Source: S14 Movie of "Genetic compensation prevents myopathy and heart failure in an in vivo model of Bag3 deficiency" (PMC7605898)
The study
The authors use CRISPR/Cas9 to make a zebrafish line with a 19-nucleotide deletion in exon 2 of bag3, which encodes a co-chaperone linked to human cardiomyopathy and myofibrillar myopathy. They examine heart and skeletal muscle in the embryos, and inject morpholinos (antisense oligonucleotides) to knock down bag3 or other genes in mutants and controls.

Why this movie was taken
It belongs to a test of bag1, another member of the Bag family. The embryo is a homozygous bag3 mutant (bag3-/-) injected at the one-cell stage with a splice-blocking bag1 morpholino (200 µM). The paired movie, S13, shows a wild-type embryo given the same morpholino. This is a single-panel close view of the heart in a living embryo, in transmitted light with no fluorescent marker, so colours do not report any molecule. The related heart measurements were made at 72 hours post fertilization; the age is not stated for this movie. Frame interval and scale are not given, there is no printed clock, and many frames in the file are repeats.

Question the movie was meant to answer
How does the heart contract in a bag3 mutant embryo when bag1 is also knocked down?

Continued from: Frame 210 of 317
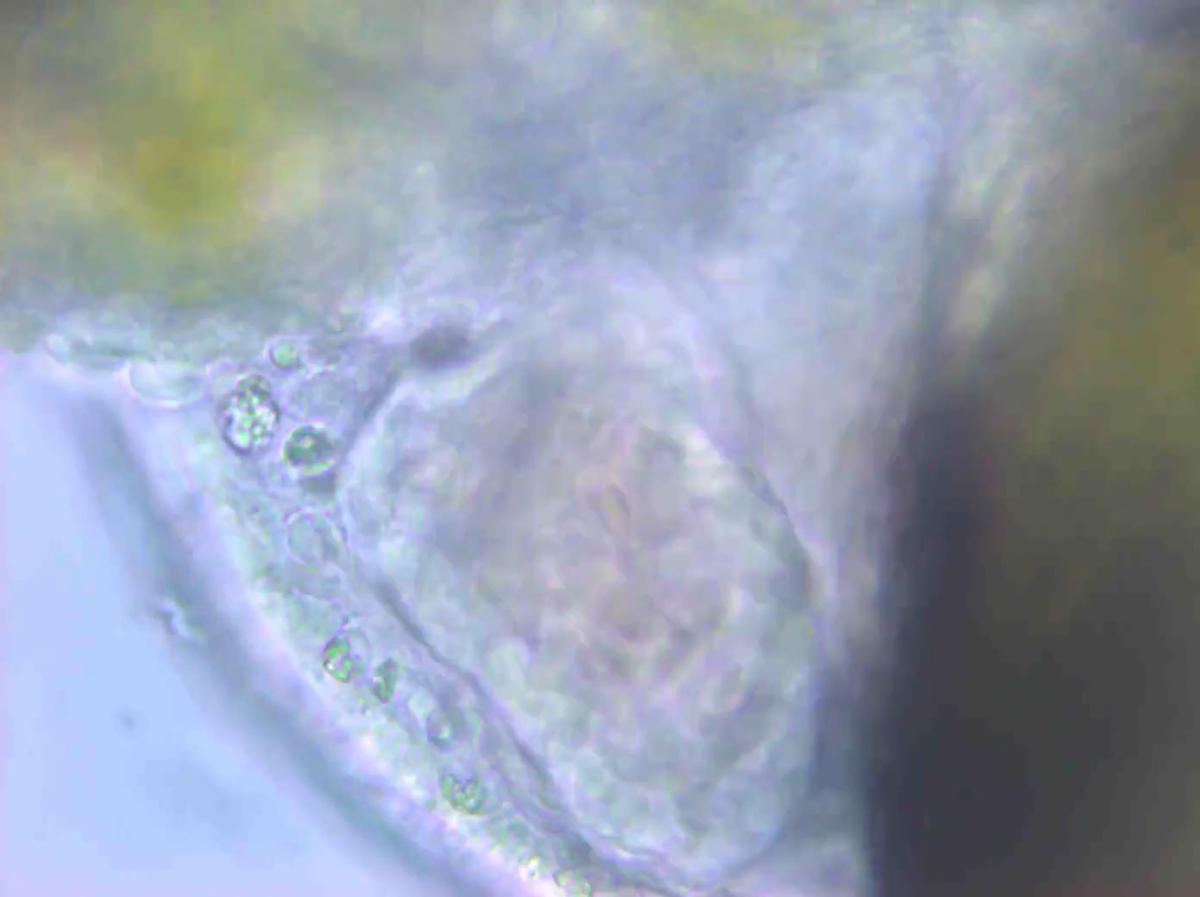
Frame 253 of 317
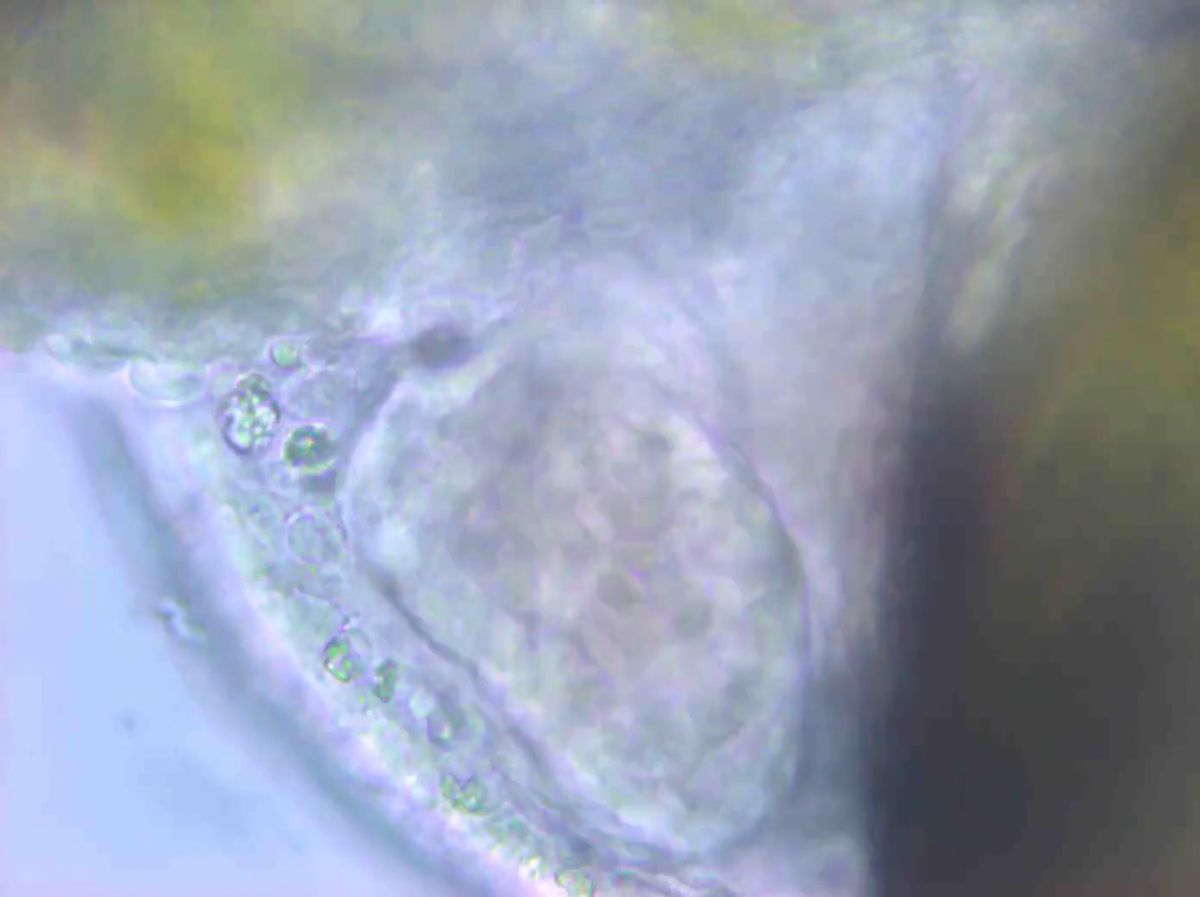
The heart is still contracting and refilling as a whole, and its tissue has not visibly changed. The large chamber, probably the ventricle, is now a little further into systole than at frame 210: the yolk-facing wall has moved inward, the free end has started to leave the body wall, and the central blood is paler, with a few rounded cells still distinct. Some blood therefore probably remains in the chamber, but overlying muscle and blood behind it prevent estimating how much was ejected.

One whole beat separates the two frames. The chamber shortens until its free end is narrow and withdrawn, with blood showing only centrally and toward the head. By the next distinct image it has widened around a soft-edged blood pool, and one image later oval cells pack the lumen almost to the wall. It then takes several images to narrow again. Refilling is thus quicker than emptying, as expected if the muscle releases quickly and incoming atrial blood pushes into a slack, compliant wall. Relaxation still accommodates a full load. No valve is visible to show inflow or outflow directly.

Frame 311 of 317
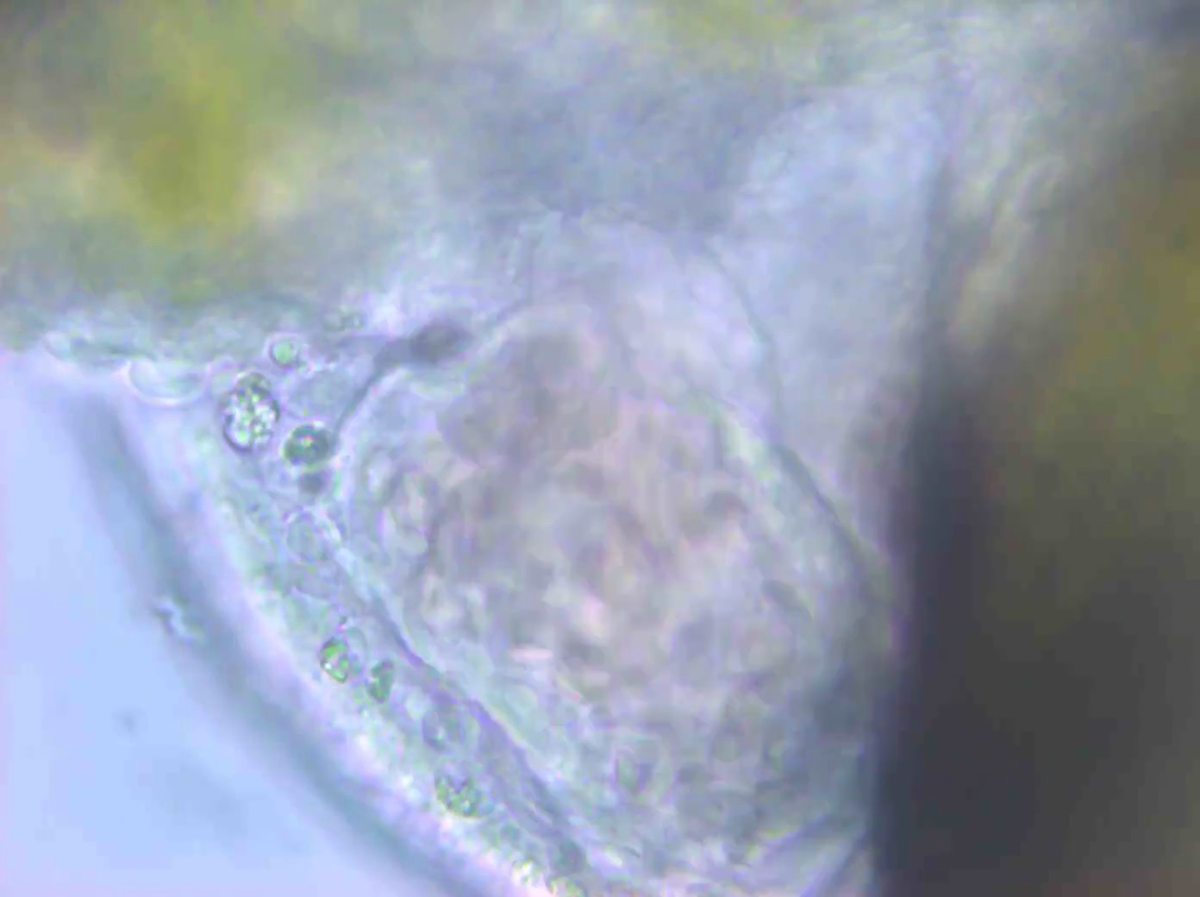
The heart has finished one contraction, refilled, contracted again and filled once more, and the large chamber, probably the ventricle, is now just entering a new systole. The free end still lies against the body wall and the yolk-facing side still bulges, but the wall near the head has begun to draw inward and the crisp, packed blood cells have blurred, probably as the first shortening sets blood moving.

During the intervening beat the wall passes through almost the same partly contracted shape as in the previous frame, with the blood cells arranged differently. This is therefore a separate beat, suggesting that excitation recruits the myocardium reproducibly. At the start of the latest refill the yolk-facing wall near the head moves out first, while the free end and the side next to the body wall are still withdrawn. By the next distinct image, cells fill the chamber to its edges. Filling from an inlet near the head, or earlier relaxation of the muscle there, would explain this sequence.

A darker, rounded blood mass near the head, also present in early systole at frame 26, could be atrial blood lying behind the ventricle or blood near an opening. Coordinated beating persists with bag3 mutated and bag1 targeted, but output relative to controls remains unmeasured.

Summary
The embryonic heart pumps as a muscular sleeve around blood. Excitation probably spreads between cardiomyocytes and releases calcium, and their shortening thickens the wall, narrows the lumen and pulls the chamber inward. Relaxation then lets it refill. The large chamber, probably the ventricle, is already partway through contraction at frame 1 and near its smallest at frame 10. Blood cells pack it to the wall at frame 20, it is strongly contracted at frame 38, partway through systole at frames 102, 145, 210 and 253, and just leaving a filled state at frame 311.

The chamber fills nine times, about every 36 frames. The file holds only 50 distinct images, so each beat is seen in five or six. Emptying takes about three to four of these and refilling one or two. At mid-chamber the outer width shrinks by roughly a quarter from filled to contracted. The filled and contracted wall positions stay nearly constant from first beat to last, so the heart cycles fairly steadily, without visible dilation, fatigue or a stalled wall segment. Real times are unavailable.

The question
The movie answers this partly. With bag3 mutated and bag1 targeted, the large chamber contracts as a whole, relaxes and refills over nine repeated beats. Frames 20 and 38 show the filled and contracted extremes, and frames 102, 210 and 311 show that the cycle persists. No gross contractile failure or pericardial swelling is visible in this view.

The paired wild-type embryo with the same morpholino (S13) shows the same kind of beat: the free end draws back, the lumen narrows over several images, and refilling is quick, starting around a smooth blood pool. The authors' legends call contractility regular in that embryo and in bag3 mutants alone (S8), but reduced in bag3 mutants given a bag2 morpholino (S11). This heart looks more like the regular group, which would fit BAG1 being dispensable at this stage, but that is a visual judgement on single embryos in different orientations.

The movie does not establish normal function. Rate, ejection fraction and output cannot be measured without time, scale and clear inner borders, and mild weakness could be missed. A conclusion about compensation needs more animals and proof that bag1 splicing was blocked.

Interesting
1. The blood pool narrows before the outer wall retreats (frames 26 to 38, and again at 102). The myocardium may thicken inward, with early trabeculae or matrix filling space; in embryonic heart tubes, cardiac jelly is known to act as such a filler [PMC6463132]. Tilt could mimic this. I am moderately sure. High-speed light-sheet imaging of labelled myocardium and endocardium would test it.

2. Pink blood remains centrally at the strongest contraction (frame 38), and a dark, rounded blood mass lies near the head at frames 26 and 311. This could mean incomplete ejection, backflow, or atrial blood behind the ventricle; in S13 a blood column shows behind the contracted ventricle and beyond its outline, which favours the last. Incomplete emptying would not itself be abnormal, since wild-type ejection fraction is only about 50% at 72 hours [PMC13262856]. I have low confidence in any one reading. Tracking labelled red cells through both valves, with volume measurements against controls, would separate them.

3. In at least four refills (after frames 7, 77, 146 and 292) the wall near the head moves outward while the free end is still withdrawn. Atrial blood entering at that end, or earlier relaxation of the muscle there, would both explain this. I am moderately sure of the order, less so of the cause. A calcium or voltage reporter imaged at over 100 frames per second would separate them, and would also rule out aliasing of the beat. At the wild-type rate of about 171 beats per minute at 72 hours [PMC13262856], the 5.6 images per beat would mean about 16 images per second, a plausible camera rate, so I think aliasing is unlikely.

